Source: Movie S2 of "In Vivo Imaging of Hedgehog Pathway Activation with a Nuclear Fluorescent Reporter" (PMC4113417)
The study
The authors make transgenic zebrafish in which Gli transcription factors, the effectors of the Hedgehog (Hh) pathway, drive a red fluorescent protein sent to the nucleus. They test how well it reports Hh pathway activity in living fish. In the somites, notochord-derived Hh signals are known to induce slow-twitch muscle fibres and muscle pioneer cells.

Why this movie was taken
It is part of the description of the reporter in embryos. A live Tg(8xGliBS:mCherry-NLS-Odc1) embryo, with no treatment stated, is filmed from 13 to 17 hours post fertilization. Bright spots are nuclear mCherry, shown in grey, marking cells with Gli-dependent expression; the Odc1 tag destabilizes the protein so that the signal turns over faster. Single panel: midline region between the second and seventh somites, dorsal view, anterior up. One frame per minute, 240 frames, played at 30 frames/s. Field of view 260 × 260 µm (about 0.43 µm per pixel); no printed clock or scale bar.

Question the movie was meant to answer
Where are the reporter-positive cells in the midline and somites, and what, if anything, changes in their position or brightness over these four hours?

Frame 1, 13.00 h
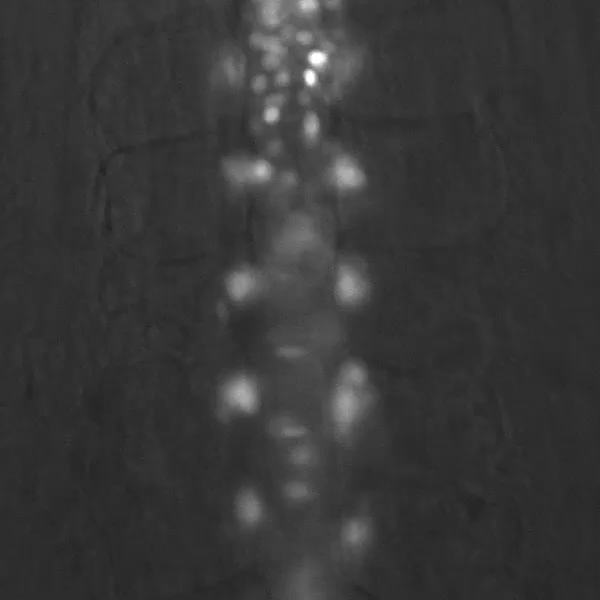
Sonic hedgehog and related ligands leave the notochord and floor plate and act on neighbouring cells, where Smoothened signalling converts Gli factors into activators. In the somites, the cells beside the notochord (adaxial cells) receive the most ligand; in other work most become slow fibres that migrate outward, while 2 to 6 per somite become muscle pioneers that stay medial (PMC3486873). Here Gli activity drives nuclear mCherry, so brightness reports recent Gli-dependent transcription, delayed by fluorophore maturation and shortened by Odc1-driven degradation. The film tests which cells respond, and whether they move or change their output.

At 13 h the response is already patterned. Each somite has a compact group of positive nuclei on either side of the midline, repeating about every 50 µm and, where borders are visible, lying near mid-somite. In the companion film of a younger trunk, continuous columns of positive adaxial nuclei gather into just such groups as somites mature. Each group is therefore probably a cluster of several adaxial nuclei; its position does not single out muscle pioneers, which other work traces to the anterior-most adaxial cells (PMC3486873). The lateral somite is dark, as expected of cells far from the source or below the reporter's threshold. Between the pairs, a few dim, transversely flattened nuclei probably belong to stacked notochord cells. Anteriorly, many small, crowded nuclei with very unequal brightness are probably ventral neural tube or floor plate, seen there perhaps because the focal plane sits more dorsally relative to the tissue.

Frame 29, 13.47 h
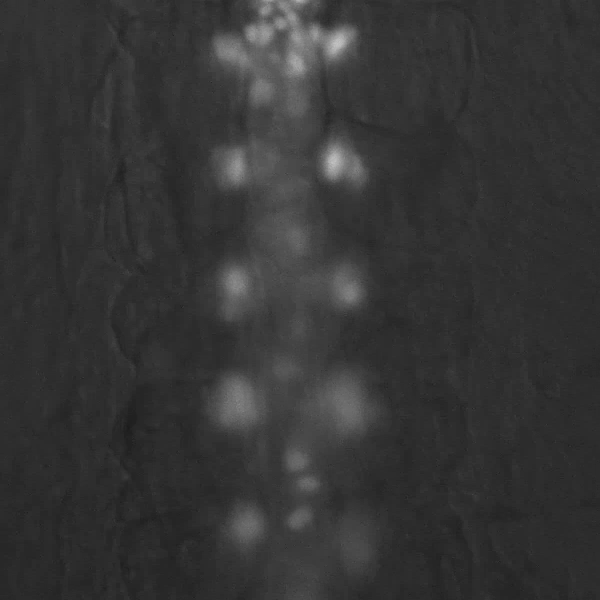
The Hh response remains confined to the midline and the medial somite, and tissue growth rather than a change in signalling probably explains most of what moved. Paired groups beside the midline spread gradually along the axis, from about 49 to 52 µm apart, consistent with somite lengthening, although straightening of the curved trunk could contribute. They do not move laterally; one anterior group now resolves into a bright nucleus and a dimmer, more lateral neighbour.

Midline cells slide tailward past the somites. Three rounder posterior nuclei move about 12 µm and a thin transverse nucleus ahead of them about 7 µm, while the flanking groups move about 3–7 µm. The flat bar that first overlay the leading round nucleus blurs out while that nucleus sharpens beside it, so these are probably two cells at different depths, not one cell rounding up. The bars fit stacked notochord cells; the round, nearly single-file nuclei may be ventral notochord or hypochord.

The crowded small nuclei drop out progressively from posterior to anterior while the anterior muscle groups sharpen and the posterior ones blur. That pattern suggests the focal plane is moving deeper relative to the tissue, not Gli shutdown, and supports placing those nuclei in ventral neural tube.

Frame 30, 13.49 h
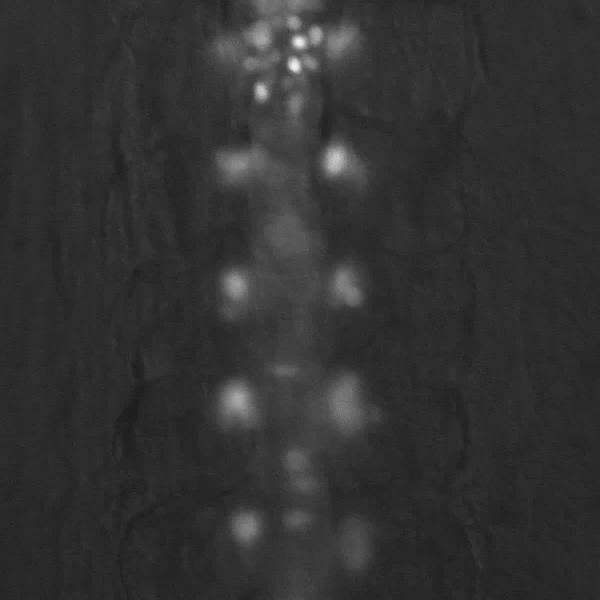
The Hh response did not measurably change in this single minute; the optical section shifted, probably back toward the dorsal side, and revealed nuclei that had seemed lost. The crowded anterior nuclei are crisp and bright again, too fast for new Gli-driven transcription, translation and mCherry maturation. This confirms that their earlier fading was not pathway shutdown and strengthens a ventral neural tube identity.

The paired groups in the somites stay within about 1–2 µm of where they were. Anterior groups blur while posterior ones sharpen, reversing the earlier trend. One right-hand mid-trunk group now shows two overlapping lobes, probably two nuclei already present rather than a division.

The thin transverse midline nucleus is sharp again, now about 9 µm tailward of where it was equally sharp at 13.00 h, so its sliding is not just an effect of depth; its shape fits a stacked notochord cell. The three posterior midline nuclei soften instead, so they probably lie deeper, in ventral notochord or hypochord.

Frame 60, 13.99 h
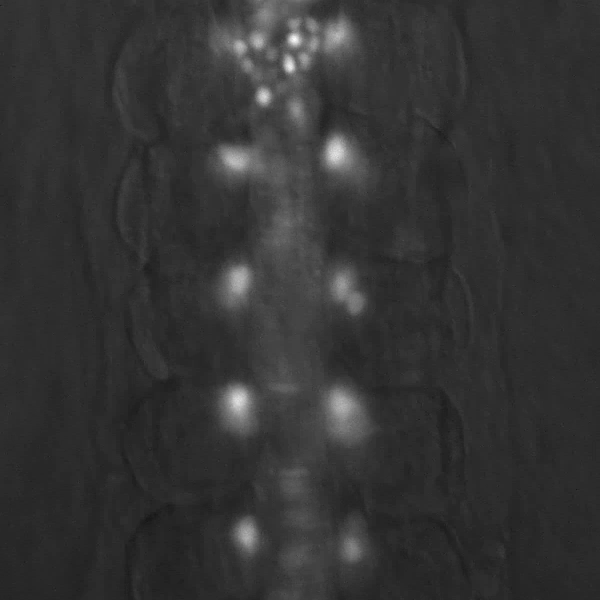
The notochord is sliding tailward past the somites while the Hh response keeps its pattern. The thin transverse midline nucleus stays in focus throughout and moves steadily about 8 µm posteriorly, whereas the paired groups beside it shift only about 1 µm. Changing depth alone would not easily explain this. Notochord cells probably intercalate and stack as the axis lengthens; in older embryos notochord cells are also displaced tailward relative to the somites (PMC8327291). Spacing between successive paired groups grows slightly, to about 54 µm.

Posteriorly, a thin bar emerges at the leading rounded nucleus and the two draw about 6 µm apart, while the rounded nuclei soften into faint, broad rungs and drift about 10 µm tailward. The bar and the rounded nucleus are therefore separate cells. The bar fits the notochord; the rounded row still fits a deeper layer, ventral notochord or hypochord, losing focus as the section stays more dorsal.

The two-lobed mid-trunk group separates into two nuclei, the second lying posterolaterally, with no mitotic figure visible. Several paired groups look brighter and more compact. Their summed signal also rises by about 10–30%, so some reporter accumulation is possible, although focus contributes. The lateral somite stays dark, with no sign of outward slow-fibre migration.

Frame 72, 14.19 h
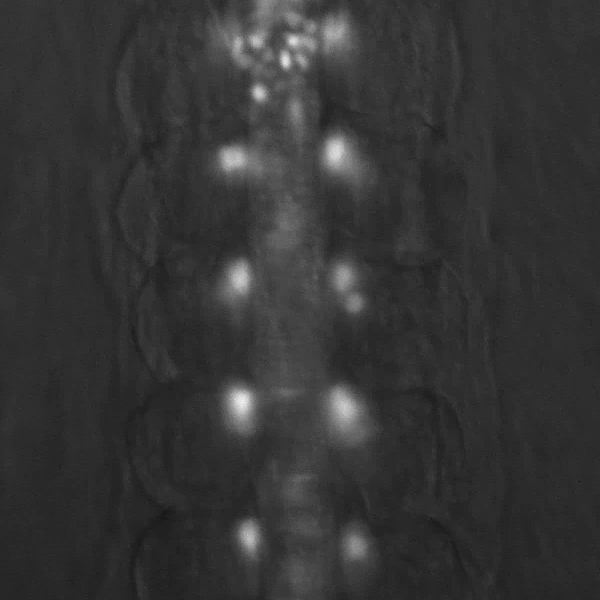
The notochord keeps sliding tailward past the somites, while Gli-driven expression holds its pattern. The thin transverse nucleus and the first bar of the posterior ladder each move about 2 µm posteriorly, whereas the paired groups beside the thin nucleus barely shift. Their matching movement supports the view that both belong to the stacked notochord. The crowded anterior nuclei move about 2 µm the other way, so the probable ventral neural tube and the notochord are drifting apart along the axis, as expected if midline tissues extend at different rates.

Within the mid-trunk somite, the two resolved nuclei separate further, from about 10 to 13 µm, and line up more nearly along the body axis. Nearly all of this comes from the more medial nucleus moving gradually headward by about 4 µm; the group across the midline shifts only about 1 µm the same way. The steady drift of one nucleus while its partner stays put suggests local rearrangement or elongation of medial muscle precursors, although a changing focal plane could favour different parts of each group. Neither nucleus migrates laterally, and the lateral somite remains dark.

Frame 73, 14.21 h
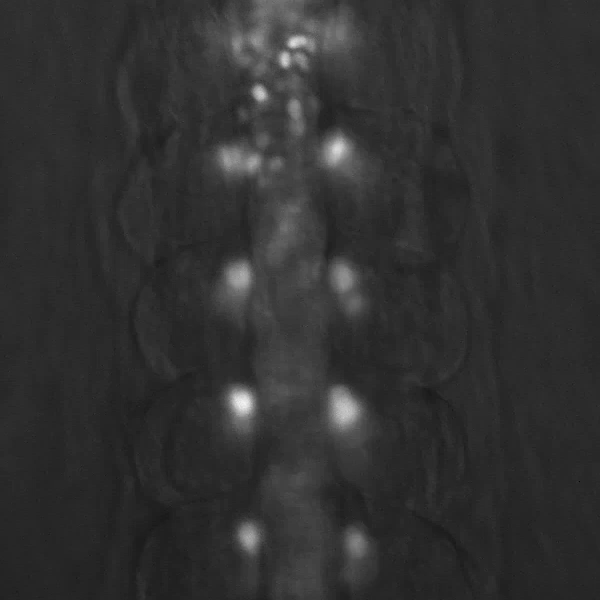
The Hh response did not measurably change in this minute; the optical section probably moved dorsally again. Small positive nuclei now appear farther posteriorly, including two just medial to the left-hand anterior muscle group, too abruptly for new Gli-driven expression and mCherry maturation. They probably extend the ventral neural tube or floor plate population tailward, so its apparent posterior limit has been set partly by imaging depth. The most anterior nuclei and neighbouring muscle group blur at the same time, as expected if the section cuts the curved trunk obliquely.

The thin transverse nucleus and the posterior ladder of bars disappear together, supporting their shared location in the deeper notochord. Their loss gives no evidence of falling Hh activity.

The paired muscle groups stay within about 1 µm. The two mid-trunk nuclei blur but remain about 12 µm apart, so their recent separation is not simply erased by refocusing, which modestly favours real rearrangement. The lateral somite remains dark.

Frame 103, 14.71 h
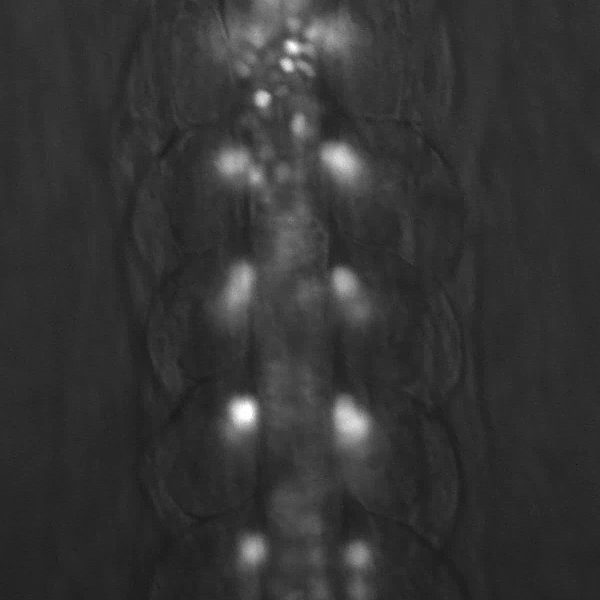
The trunk keeps lengthening while Gli-driven expression holds its mid-somite pattern. The paired muscle groups shift tailward by a graded amount, from roughly 1–4 µm anteriorly to about 6 µm posteriorly, so spacing between the last two pairs reaches about 60 µm. Tissue growth probably explains this, although trunk straightening or whole-embryo drift could contribute.

The probable ventral neural tube nuclei also move tailward, about 1–2 µm anteriorly and 6 µm posteriorly. The two beside the left anterior muscle group slip past it, suggesting that this tissue stretches too. The earlier headward movement therefore did not continue, and my suggestion of steady separation from the notochord is weakened.

On both sides, several muscle groups become more oblique, extending posterolaterally. Their rough mirror symmetry hints at rearrangement or additional nuclei coming into view, but depth changes could also contribute. One left mid-trunk nucleus brightens gradually, and the summed signal of the muscle groups on both sides rises by about a fifth to a third within this half hour. Summing over each group makes sharper focus a weaker explanation, so reporter is probably accumulating, although slow depth change may add to it. The lateral somite remains dark.

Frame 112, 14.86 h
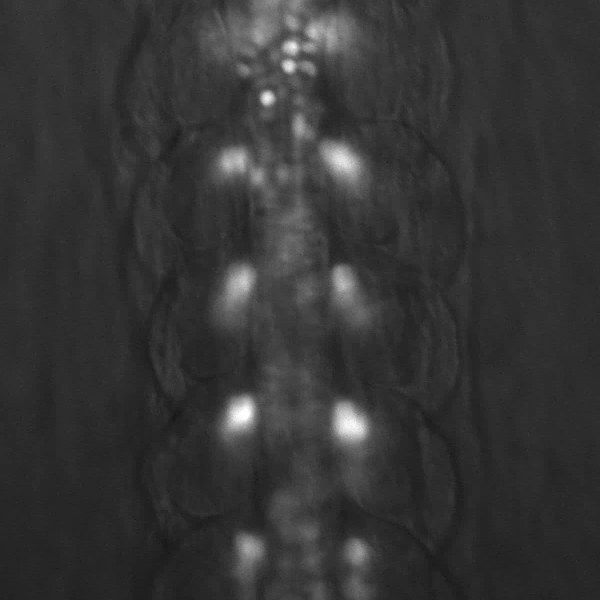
The medial muscle precursors are probably rearranging within their somites while the Hh-responsive pattern holds. The left posterior mid-trunk group gradually changes from a compact spot to an oblique shape extending posterolaterally, coming to mirror its partner and resemble the pair ahead. This strengthens the idea of a shared rearrangement or of neighbouring positive cells becoming visible, although a slow depth change could contribute. The right-hand partner now looks brighter too, so the earlier one-sided brightening is weaker evidence for reporter accumulation in a single cell.

In the probable ventral neural tube, one bright nucleus moves steadily about 2 µm toward the midline while its neighbours shift less than 1 µm. This local movement cannot be whole-embryo drift; it may reflect convergence of neural cells or movement of the nucleus within its cell.

The paired groups remain within about 1–2 µm and their spacing does not measurably grow, so any elongation is too slow to resolve here. The lateral somite stays dark.

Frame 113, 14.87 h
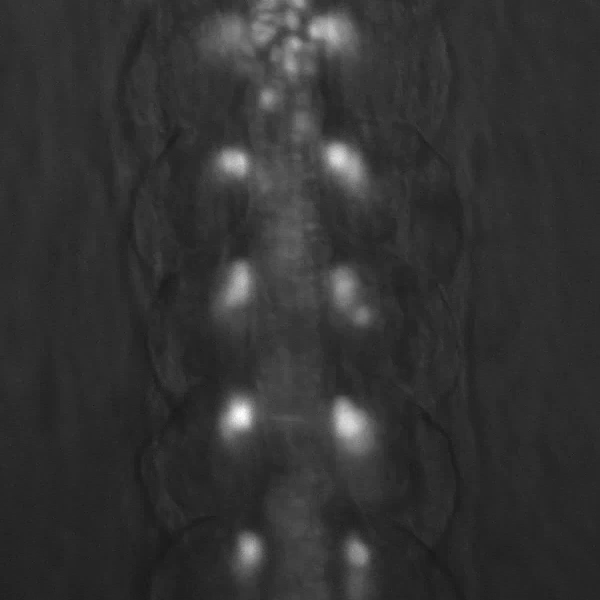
The Hh response did not measurably change in this minute. The optical section probably moved deeper, reversing the shift seen at 14.21 h. A thin transverse nucleus, probably in the stacked notochord, abruptly reappears between the left and right muscle groups of the posterior mid-trunk somite. Meanwhile the small, probable neural tube nuclei beside the left anterior group fade. Further forward, a different, densely packed set of positive nuclei sharpens, so Gli-driven expression probably spans several depths of the ventral neural tube or floor plate.

In the right mid-trunk group ahead of that pair, the blurred posterolateral extension resolves into a separate round nucleus, about 16 µm from its medial partner. It appears too quickly for new reporter expression or migration. The oblique shape therefore came at least partly from neighbouring positive cells at different depths, which weakens my suggestion at 14.86 h that the precursors were rearranging. The muscle groups otherwise hold their positions within about 1–2 µm, and the lateral somite remains dark.

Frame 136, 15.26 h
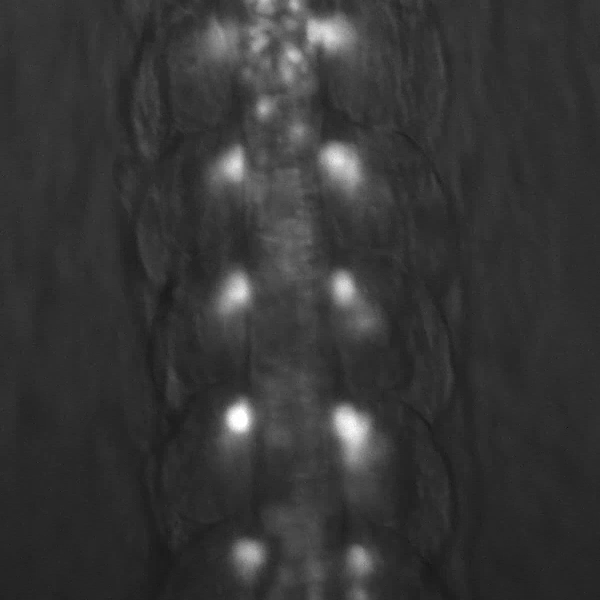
The probable ventral neural tube is sliding tailward past the somites while the Hh response keeps its mid-somite pattern. Two positive nuclei between the first and second muscle groups move steadily about 3–4 µm posteriorly, and the crowded nuclei ahead move about 2 µm, whereas the nearby muscle groups shift only about 1 µm. Faster axial extension of midline tissue than of paraxial muscle would explain this.

In the right mid-trunk somite, the posterolateral nucleus blurs and drifts outward, widening its distance from the sharper medial nucleus from about 15 to 18 µm. This could be early separation of a slow-fibre precursor from one that stays medial, but its blurring makes the position uncertain. Across the next pair, the left nucleus becomes rounder and brighter over several minutes while its partner extends posteriorly; reporter accumulation is possible, but focus could also explain it.

The thin notochord nucleus fades gradually, probably leaving the focal plane. Spacing between groups does not clearly grow, and the lateral somite remains dark.

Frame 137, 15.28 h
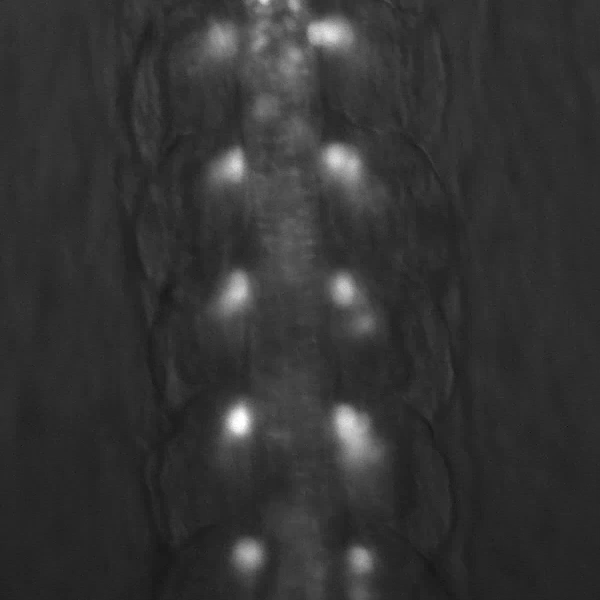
The Hh response did not measurably change in this minute. The optical section probably moved deeper again: the two probable neural tube nuclei between the first and second muscle groups blur, while a faint transverse bar, probably the thin notochord nucleus, reappears between the fourth pair. Its return supports the view that it faded by leaving focus, not by losing Gli-driven reporter.

In the right mid-trunk somite, the posterolateral nucleus sharpens into a compact spot about 18 µm from its medial partner. The wider spacing was therefore not just blur, but it lies mainly along the body axis, which weakens my suggestion that this was early outward migration of a slow-fibre precursor. Somite lengthening or local rearrangement would fit better.

The right-hand groups ahead of and behind this somite also show clearer lobes or posterolateral shoulders, too suddenly for new expression. Each probably contains several positive cells, the more lateral ones deeper. The lateral somite remains dark.

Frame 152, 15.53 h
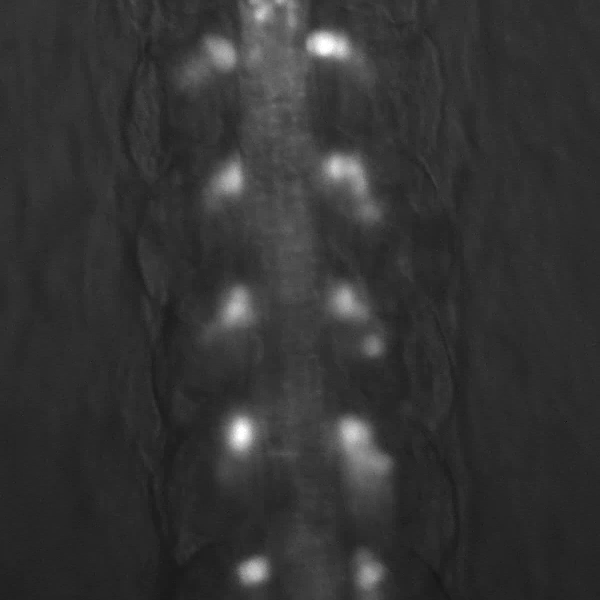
Positive muscle precursors are probably separating within the somite while the mid-somite Hh response persists. In the right mid-trunk somite, the posterolateral nucleus stays compact and moves away from its medial partner, the gap growing from about 18 to 23 µm. It widens gradually to about 21 µm, which a focus jump would not easily explain, but the last 2 µm or so appears within one refocused minute near 15.5 h and is less certain. Most of the movement is along the body axis, with perhaps 2–3 µm outward, so axial rearrangement or cell elongation fits better than slow-fibre migration.

The muscle groups all shift about 4–8 µm tailward with little change in spacing, so whole-trunk drift probably dominates. The thin notochord nucleus moves about 9 µm, nearly 3 µm farther than the left group beside it, supporting continued notochord sliding.

The probable neural tube nuclei between the first pairs fade, while posterolateral positive cells emerge in several groups on both sides. A gradually deepening section probably explains both. The far lateral somite remains dark.

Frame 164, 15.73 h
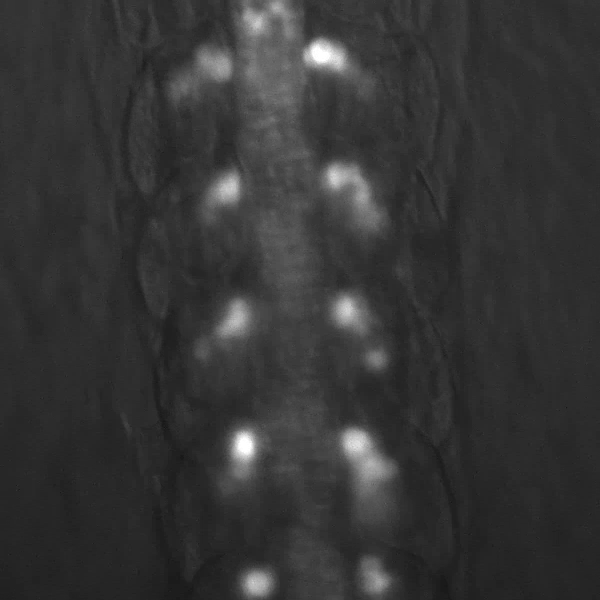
Additional positive muscle precursors are becoming visible, so the Hh-responsive population looks like an oblique row in each medial somite. On the left of the mid-trunk somite, a faint tail gradually resolves into a dim, separate nucleus about 20 µm posterolateral to its partner, mirroring the right side. Behind it, the bright left nucleus gains a weaker posterior neighbour. A slowly deepening section or rising reporter could explain both; no division is visible.

On the right, the mid-trunk pair separates more slowly, from about 23 to 25 µm, still mainly along the body axis, which supports axial rearrangement or elongation. The first left group's dim outer nucleus moves about 2–3 µm farther from its medial partner. Because this is partly lateral, it could be early slow-fibre displacement, but the blur leaves that tentative.

All groups drift about 3–5 µm tailward with nearly constant spacing. The fading notochord nucleus moves about 6 µm, only weak support for continued sliding. The far lateral somite remains dark.

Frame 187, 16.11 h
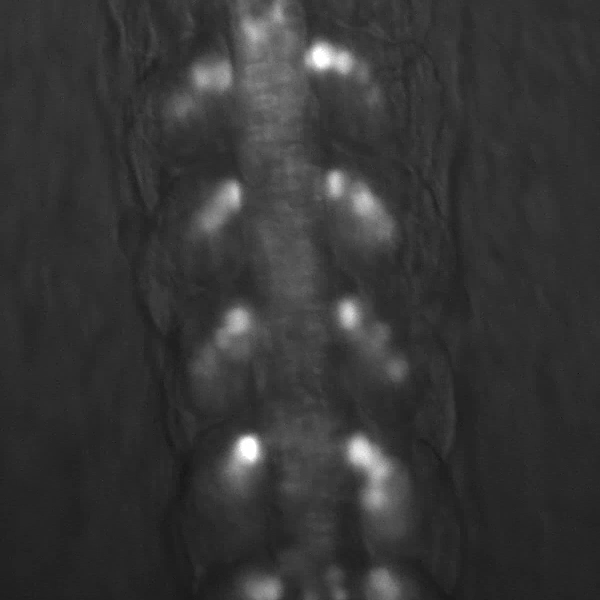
A Hedgehog-responsive muscle precursor is now moving outward, the clearest sign so far of possible early slow-fibre displacement. On the right of the mid-trunk somite, the outermost nucleus advances steadily about 9 µm laterally while its medial partner shifts only 1–2 µm, opening the gap from about 25 to 32 µm. Its axial movement stalls midway while the outward movement continues, so my earlier reading of mainly axial rearrangement no longer covers this cell. Its left counterpart barely moves laterally, so somite-wide migration is not shown; local reshaping remains possible.

Other positive cells fill in the oblique rows: a nucleus emerges between the right pair, the first right group separates into two, and the last complete right group becomes a chain of about three. Deeper focus or accumulating reporter could explain these. The left nucleus opposite that chain stays very bright, but its posterior neighbour blurs into a tail, probably by leaving focus. The far lateral somite remains dark.

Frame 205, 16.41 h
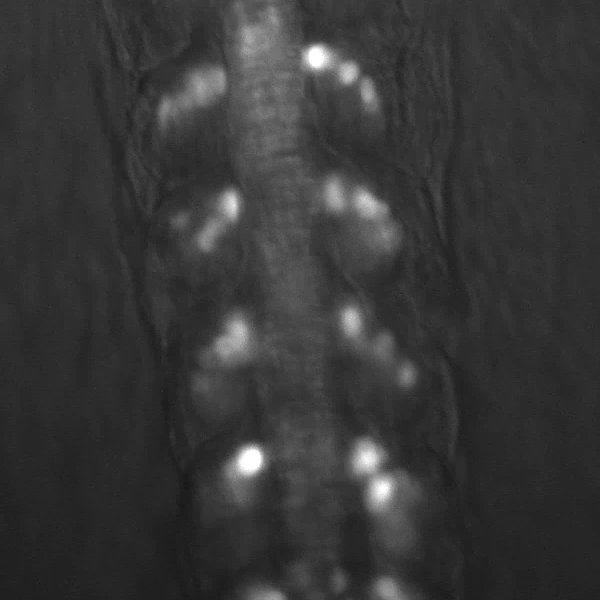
Hh-responsive muscle cells are spreading outward in more than one somite, which makes early slow-fibre displacement more credible. On the right of the mid-trunk somite, the outermost nucleus moves about another 4 µm laterally while its medial partner moves only about 1 µm; this is slower than before. In the first right group the two medial nuclei separate from about 10 to 15 µm, and a third resolves farther out, forming an arc. The left arc also extends roughly 5 µm outward, so the movement no longer looks confined to one cell. Curvature revealed by a deepening section could mimic part of this.

In the second left group, a dim positive nucleus emerges about 22 µm lateral to its medial neighbour. It was not seen travelling there, so it probably came into focus or gained reporter.

In the last complete right group, the posterior two of the three spots merge into one bright nucleus. I may therefore have overcounted that chain, although overlapping nuclei remain possible. The far lateral somite remains dark.

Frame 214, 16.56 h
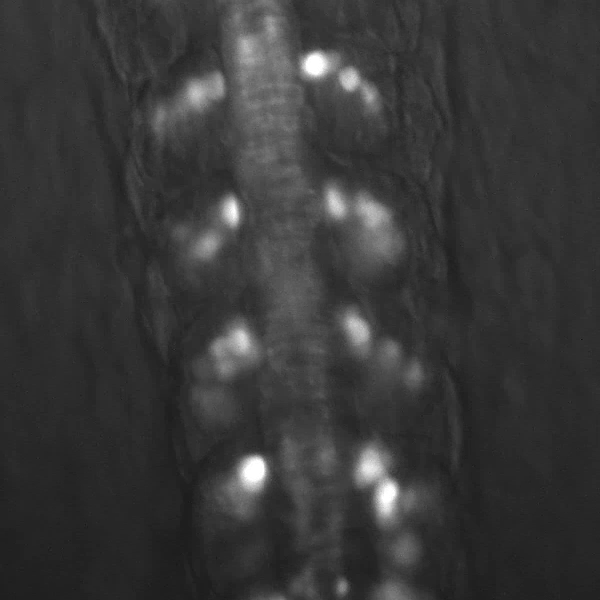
Hh-responsive cells keep their oblique rows and outward spreading continues at about its recent pace, which keeps early slow-fibre displacement plausible. On the right of the mid-trunk somite, the outermost nucleus moves about 3.5 µm laterally and dims, while its medial partner moves about 1.5–2 µm the same way. Part of the movement is therefore embryo drift, but the lateral distance between them still grows by nearly 2 µm in nine minutes, close to the rate of the preceding interval. The medial nucleus moves about 3 µm tailward while the outermost one hardly does, turning the row slightly more transverse.

The left mid-trunk group resolves into about three lobes, probably separate precursors. Behind it on the right, the posterior bright nucleus becomes elongated and a dim round one emerges about 25 µm farther back, so that somite's positive population is larger than the single merged spot suggested. Transverse bars sharpen along the anterior midline, consistent with stacked notochord cells, while two faint parallel lines begin to show farther back. A changed section probably explains these appearances better than new Gli activity, though its direction is unclear here. The far lateral somite remains dark.

